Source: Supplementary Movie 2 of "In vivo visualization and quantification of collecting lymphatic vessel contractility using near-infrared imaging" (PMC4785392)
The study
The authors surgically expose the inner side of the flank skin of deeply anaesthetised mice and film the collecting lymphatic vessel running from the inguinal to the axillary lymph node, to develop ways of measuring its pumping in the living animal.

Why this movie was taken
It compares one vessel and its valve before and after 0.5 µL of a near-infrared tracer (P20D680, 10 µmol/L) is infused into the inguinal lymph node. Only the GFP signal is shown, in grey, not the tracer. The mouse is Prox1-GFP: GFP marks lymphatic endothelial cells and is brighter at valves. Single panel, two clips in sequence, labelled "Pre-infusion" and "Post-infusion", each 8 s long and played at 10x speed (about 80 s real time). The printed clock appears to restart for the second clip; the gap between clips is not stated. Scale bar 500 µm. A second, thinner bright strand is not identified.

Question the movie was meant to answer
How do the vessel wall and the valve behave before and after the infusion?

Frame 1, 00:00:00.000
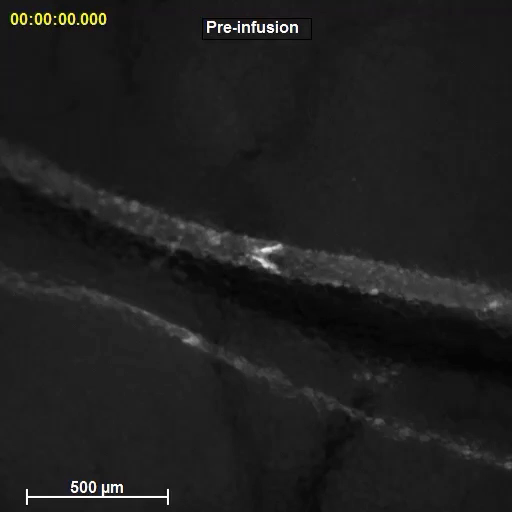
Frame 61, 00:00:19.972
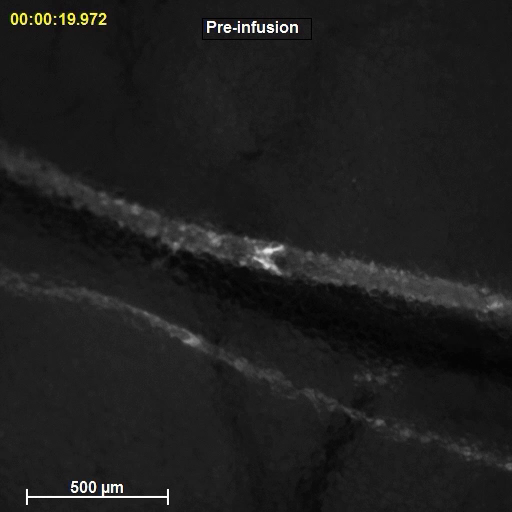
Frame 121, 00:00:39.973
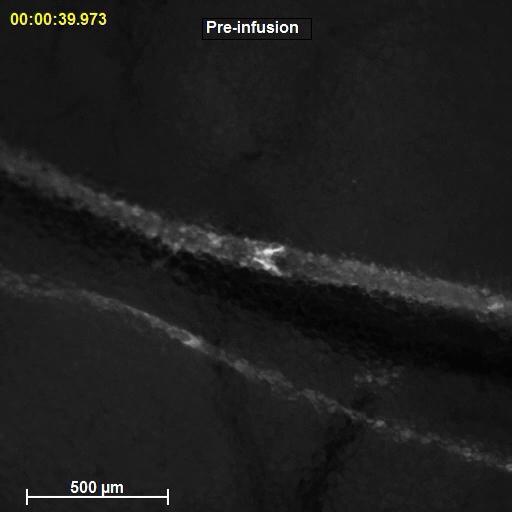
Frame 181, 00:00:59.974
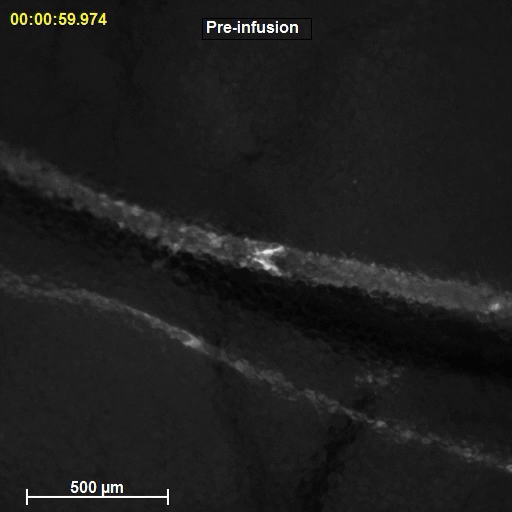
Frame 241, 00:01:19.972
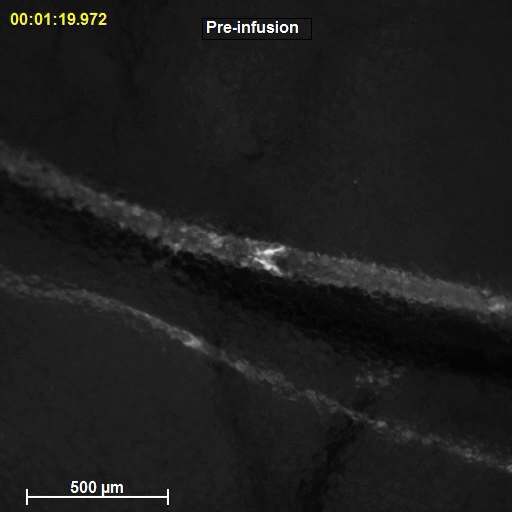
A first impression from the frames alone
The valve closes only after infusion, and only in six of eight completed strokes. Frames: the leaflets keep an open V through all eleven baseline strokes. After infusion they gather into one compact bright patch in strokes two to seven (for example frames 363, 398 and 426) and separate again (385, 412, 439). Known: lymphatic valves are biased open and need an adverse pressure to shut (PMC6650476). Inference: the vessel moved from sloshing past an open valve to gated pumping. The gain from infusion may therefore lie in one-way transport rather than in volume squeezed. Caveats: the valve looks shorter after infusion, so the vessel may have rolled and changed the viewing angle, and there is one vessel with no control infusion.

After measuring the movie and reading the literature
Lymph valve snaps shut after tracer infusion
In one mouse lymph vessel, a valve that stayed open through eleven weak beats snapped shut in six of eight beats after tracer was infused into the lymph node; the authors already report this as valve activation, and in another of their movies a valve begins to close after a contractile drug with no infusion.

What cannot be tested comes first. There is no sham infusion, pressure or lymph flow in these movies, so neither the cause nor one-way transport can be established.

The observation itself holds, in one vessel. Before infusion the leaflets keep an open V through eleven weak beats: their separation stays at 17.0-18.4 px, with a ripple of about one pixel. Afterwards the valve switches abruptly six times, for about two seconds each, and the enlarged frames show the leaflets meeting. Strokes two to seven close; strokes one and eight do not, and a ninth is truncated. So six of eight is correct. Focus and duplicate frames do not explain it. The open valve looks narrower after infusion, so some rolling is likely, but the baseline view is the clearer one and shows no closure.

The other movies both help and limit the reading. In a perfused movie the valve closes in seven of eight fillings. In the unperfused vessel of Movies 10 and 11 it stays open in more than forty vehicle beats. After PGF2a it begins to close, 23 times against 31-33 wall beats. Infusion is therefore not required for closure, in that one vessel.

Stronger beating or higher pressure is still the simplest account (about 65%), and upstream amplitude does double with closure in Movie 2, from 17% to 33%. Several results count against a simple version. Beats of 14-15% in Movie 11 gave no closure. PGF2a narrows the vessel as well as strengthening it, so the two cannot be separated. And the phase differs: in Movie 2 closure begins within a second after downstream narrowing starts, but in Movie 3 it begins while the downstream segment is still widening.

Nothing measured explains the two missed strokes. Spread direction, interval and filling overlap with the closed strokes, and shallow emptying separates them at only 7 of 43 positions.

The central claim is already in the source paper. The text and Movie 2 legend state stronger contraction and valve activation, the Discussion suggests a transmural pressure increase, and Figure 1d shows open and closed valves. Figures 2 and 4 show diameter and drug responses without valve state. Published models describe open-biased valves that need backflow to close. What remains is a stroke count, its timing and an unremarked drug effect, on at most three vessels: real, but ordinary and already reported.

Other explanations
1. Time, anaesthesia or handling, not infusion. For: no sham, unknown gap, one vessel. Against: the authors call activation 'consistent', but give no count. About 0.2.
2. The vessel rolled and baseline closures were hidden. For: open separation 17.5 px before and 13.2 after, different valve outline. Against: the baseline V is the clearer profile and has no jump in 242 frames. About 0.1 as the whole cause.
3. Narrowing or tone rather than pressure: leaflets closer together close more easily. For: Movie 11 closes only after the vessel has narrowed from about 54 to about 35 px (x=250). Against: five beats at 36-42 px did not close; in Movie 2 resting peak width is little changed upstream (33.6 before, 31.7 after). Not excluded; may act together with the main explanation.
4. Focus or motion artefact. Against: square, stroke-locked pulses, similar sharpness. About 0.01.
5. Direction of spread decides the missed strokes. Lag of x=360 behind x=100 is 1.3 and 2.1 frames when open, 0.2-2.2 when closed. No separation.
6. Weak emptying decides the missed strokes. Both open strokes have the shallowest troughs at only 7 of 43 positions. Not supported.

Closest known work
Nearest: PMC4785392, the source itself (opened): same vessel, same claim, same suggested cause. Left over: the count 6 of 8 and its timing in one vessel, and valve closure after PGF2a without infusion.
PMC6650476 (opened, passages): says valves are biased open, more so when distended, allow backflow as the downstream lymphangion contracts, and that high outlet pressure increases contraction through stretch. A model, no infusion.
PMC10044971 (opened, passages): says finite backflow from an adverse pressure must exist before an open-biased valve can close. Model, plus ex vivo segments including inguinal-axillary.
PMC10915029 and PMC11343601 (abstracts only): development and gap-junction loss affecting valve closure or back leak; not infusion.

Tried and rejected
Withdrawn from my first draft: 'missed strokes have the shallowest upstream narrowing' (true at 7 of 43 positions only), and 'closure follows downstream contraction onset' as a general rule (Movie 3 closes during downstream widening).
Also rejected: spread direction; interval (stroke 8 follows 29.0 frames, closed range 27.5-32.5); underfilling (stroke 8 starts at 31.9 px, closed 30.4-32.2 at x=330); focus, saturation and duplicate frames as the source of the pulses.
Limits: the first script failed on an import. Width at x=360 in Movie 11 and across the valve in Movie 2 jumps between edges and was not used. In Movies 10 and 11 every second frame was kept, and closure was counted by a brightness threshold (232 of 255) that baseline never reached (maximum 224) and that was confirmed by eye only for frames 461-491. The threshold used for Movie 10 (245) was chosen separately; its V is open in all 12 frames viewed and its brightness stays flat.

